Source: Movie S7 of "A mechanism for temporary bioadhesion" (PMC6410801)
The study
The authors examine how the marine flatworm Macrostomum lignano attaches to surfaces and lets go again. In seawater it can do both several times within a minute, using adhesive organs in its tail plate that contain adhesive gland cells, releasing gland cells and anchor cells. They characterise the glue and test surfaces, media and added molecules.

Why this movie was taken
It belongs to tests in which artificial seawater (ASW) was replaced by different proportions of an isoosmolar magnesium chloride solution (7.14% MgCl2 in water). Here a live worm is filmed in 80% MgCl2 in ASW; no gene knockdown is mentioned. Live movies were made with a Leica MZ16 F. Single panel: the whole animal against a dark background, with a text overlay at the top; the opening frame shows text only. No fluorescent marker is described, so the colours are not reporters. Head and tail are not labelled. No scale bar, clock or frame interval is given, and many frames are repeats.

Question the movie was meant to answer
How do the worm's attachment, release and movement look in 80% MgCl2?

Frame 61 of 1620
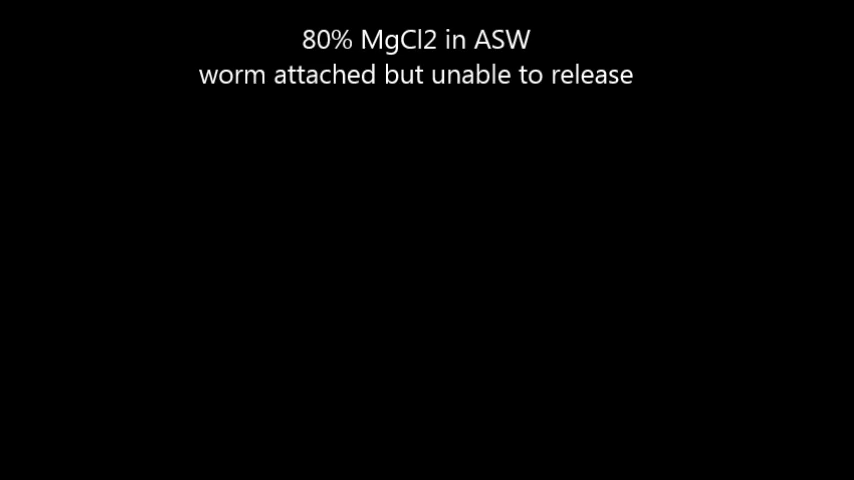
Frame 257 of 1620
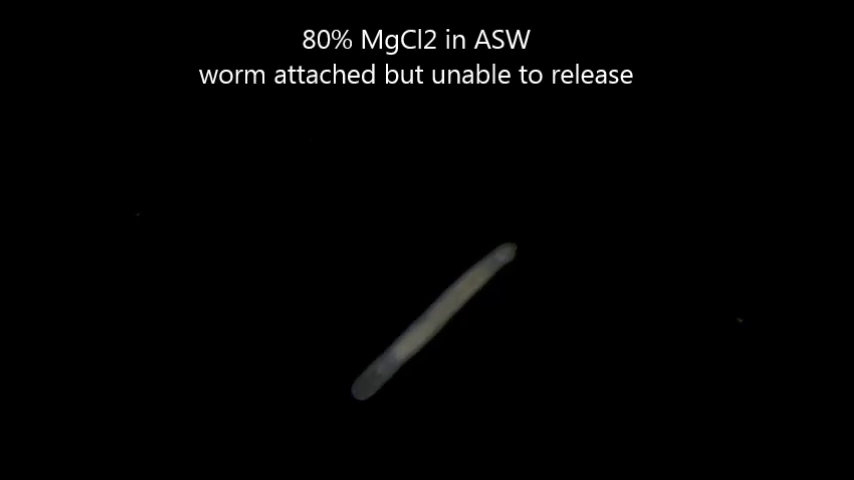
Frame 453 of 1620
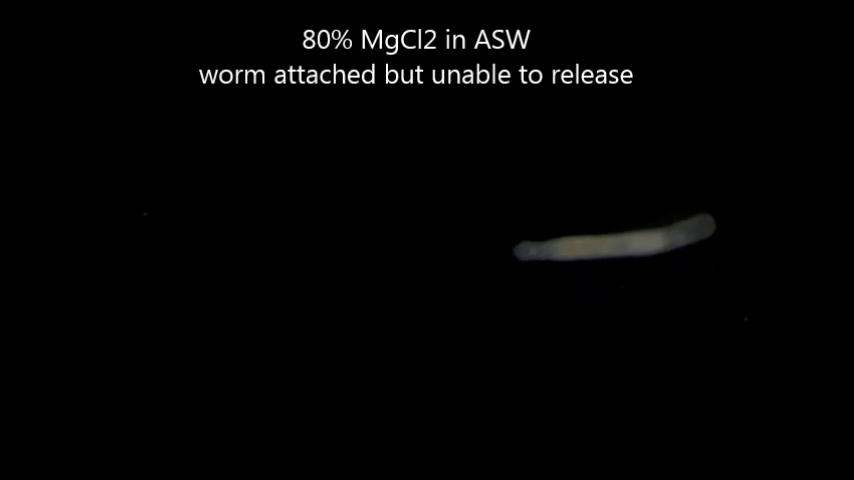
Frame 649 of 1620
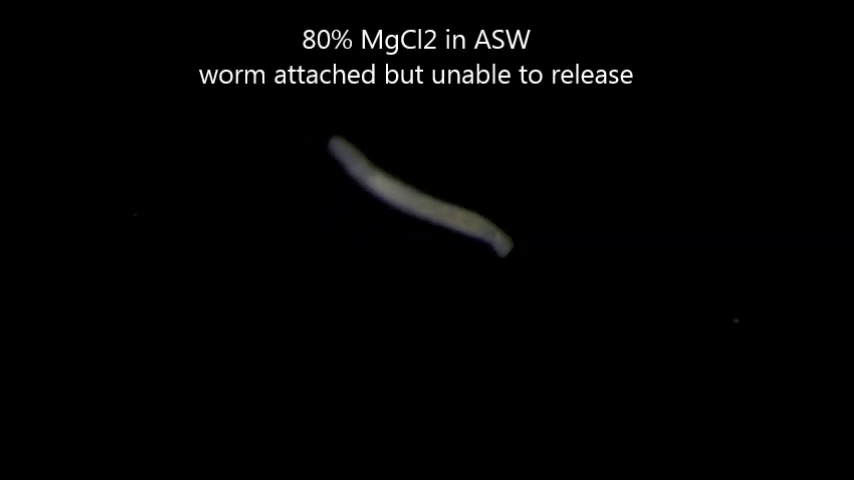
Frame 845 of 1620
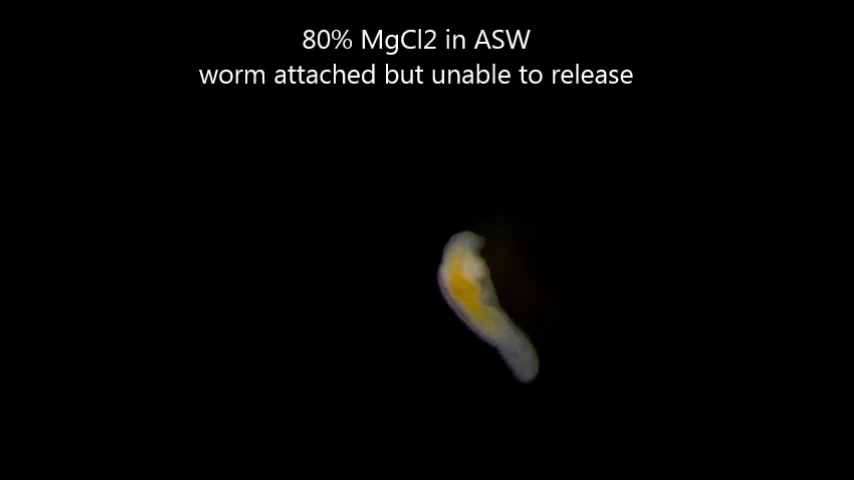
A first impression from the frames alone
The attached tail behaves like a swivel: the plate points in widely different directions around one fixed spot. Seen: the tail plate extends back from the trunk in one direction at 105-257, nearly the opposite one at 327, others at 416-461, and another at 550-727. Its end stays at the same distance from the background specks to within a few hundredths of a body length. At 594 the trunk lies on roughly the same side as at 194, but the plate is turned by tens of degrees relative to its earlier position. Inference: a bond spread along a broad rim should resist this much rotation or shift its centre. This fits one or a few adhesive organs acting as a pivot, a glue that twists, or unseen local release and re-attachment. The notes describe a half turn but not this range of plate directions, and did not use the specks as a reference. It bears on what 'attached' means in 80% MgCl2: the hold may rest on only a few organs.

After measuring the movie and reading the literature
Glued worm tail turns about a small spot
In the one worm that could be checked against fixed specks, a flatworm unable to let go in high-magnesium seawater still turned its tail plate to widely different directions around one small fixed spot, which fits a hold by only part of its row of adhesive organs.

Two tests the inference needs cannot be made here: counting the organs that hold, and measuring cumulative twist. The first needs papillae or footprints, which this movie does not resolve. The second fails because the worm rears over its tail at frames 361-409. All that follows concerns one worm (1 of 1 with a reference).

Macrostomum lignano has about 130 adhesive organs in a horseshoe under the tail plate. In Movie S1 papillae hold along the rim and the plate stays put while the trunk swings. The first worm of S7 behaves differently. Two specks beside it keep their separation (SD 0.63 px) and reveal a 10 px field shift, which I removed. After registration, pixels covered in at least 95% of 214 frames form one patch of 9x4 to 12.6x5.6 px, depending on threshold. The plate is 17-21 px wide. Mean plate direction is 217, 347 and 137 degrees in three blocks, with a continuous swing at 283-355. The observation holds, except the comparison of 594 with 194: the trunk had turned by about 60 degrees, like the plate.

Holding along the full plate width is unlikely: a fixed line of 17-20 px should leave a core of 18-21 px. But swivel and fold both survive. A swivel about the plate's end gives a core of about 9x6 px; folding over a fixed 8-12 px line gives one 8-12 px long but only about 2 px wide. The real width lies between. A corner pivot fits worse. Since 9-12 px is about half the plate's width, 'one or a few organs' is not shown. Local release with re-gluing also remains possible.

The swing about one spot is not established in any of five other movies. S9, also unable to release, gave no 95% core, but its tail is too dim to count that as a true negative. The squeezed worm in S6, without blocked release, is held by one marked corner, so partial hold is not peculiar to magnesium. Whether magnesium matters is untested.

The source reports blocked release 'despite strong movements', plots only percentage released and draws a single organ in Fig. 7B. The nearest paper I opened already says few organs are used per attachment. What remains is one measured example of wide plate turning while release is blocked: a new case of a known kind. Filming the plate from below, or staining footprints in MgCl2, would decide between twist, fold and re-gluing.

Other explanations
1. Fold or hinge on a short glued stretch with little in-plane rotation: not excluded, about as likely as true swivelling (about 50:50 within the favoured explanation). For: elongated core at 50-54 deg, rearing body, a check. Against: core wider than the fold model gives; visible edge direction changes, though the visible edge need not be the glued edge. 
2. Whole rim glued, only the trunk bends: about 7%. Against: a full-width fixed line should give an 18-21 px core; S1 looks different. 
3. Unseen local or complete release and re-attachment in place: about 20%. For: the plate is hidden in the reared frames 361-409, and organs could be swapped one at a time, as the source reports for S6. Against: a continuous swing with the spot held at 283-355, and 0% release within 30 s at 80% (Fig. 5C); that plot does not test local release. 
4. Tether of glue or debris: about 5%; none seen for this worm. 
5. Drift or registration artefact: about 3%; two specks agree.

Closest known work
Nearest: PMC4016567 (opened by keyword): in M. lignano 'only a few adhesive organs were used for one adhesion incident' (personal observation). Same: partial hold. Left as new: one worm's wide plate turning about a small fixed spot while release is blocked in MgCl2, with measurements; the few-organ idea is not new. 
PMC6410801 (source, opened): blocked release and sequential organ use; no pivot. 
PMC8621496 and PMC6745481 (opened by keyword): passages returned contain no pivot and no MgCl2 hold. PMC4890501 (opened by keyword): no match. 
Four searches gave no title or opening describing rotation about an attached flatworm tail; full texts were not all read.

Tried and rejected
Cumulative signed rotation by unwrapping azimuth: undefined in reared frames. 
Threshold 45 and 40: core lost or 2 px, so the core size depends on threshold. 
Plate width in checks failed through coding errors; fixed in a check. 
Fold against swivel simulations: did not decide. Models are simple shapes. 
S9 core: none at 95%, dim tail, inconclusive. 
Corner pivot judged by eye at 283-331: weakened by a check. 
Second S7 worm: no specks.

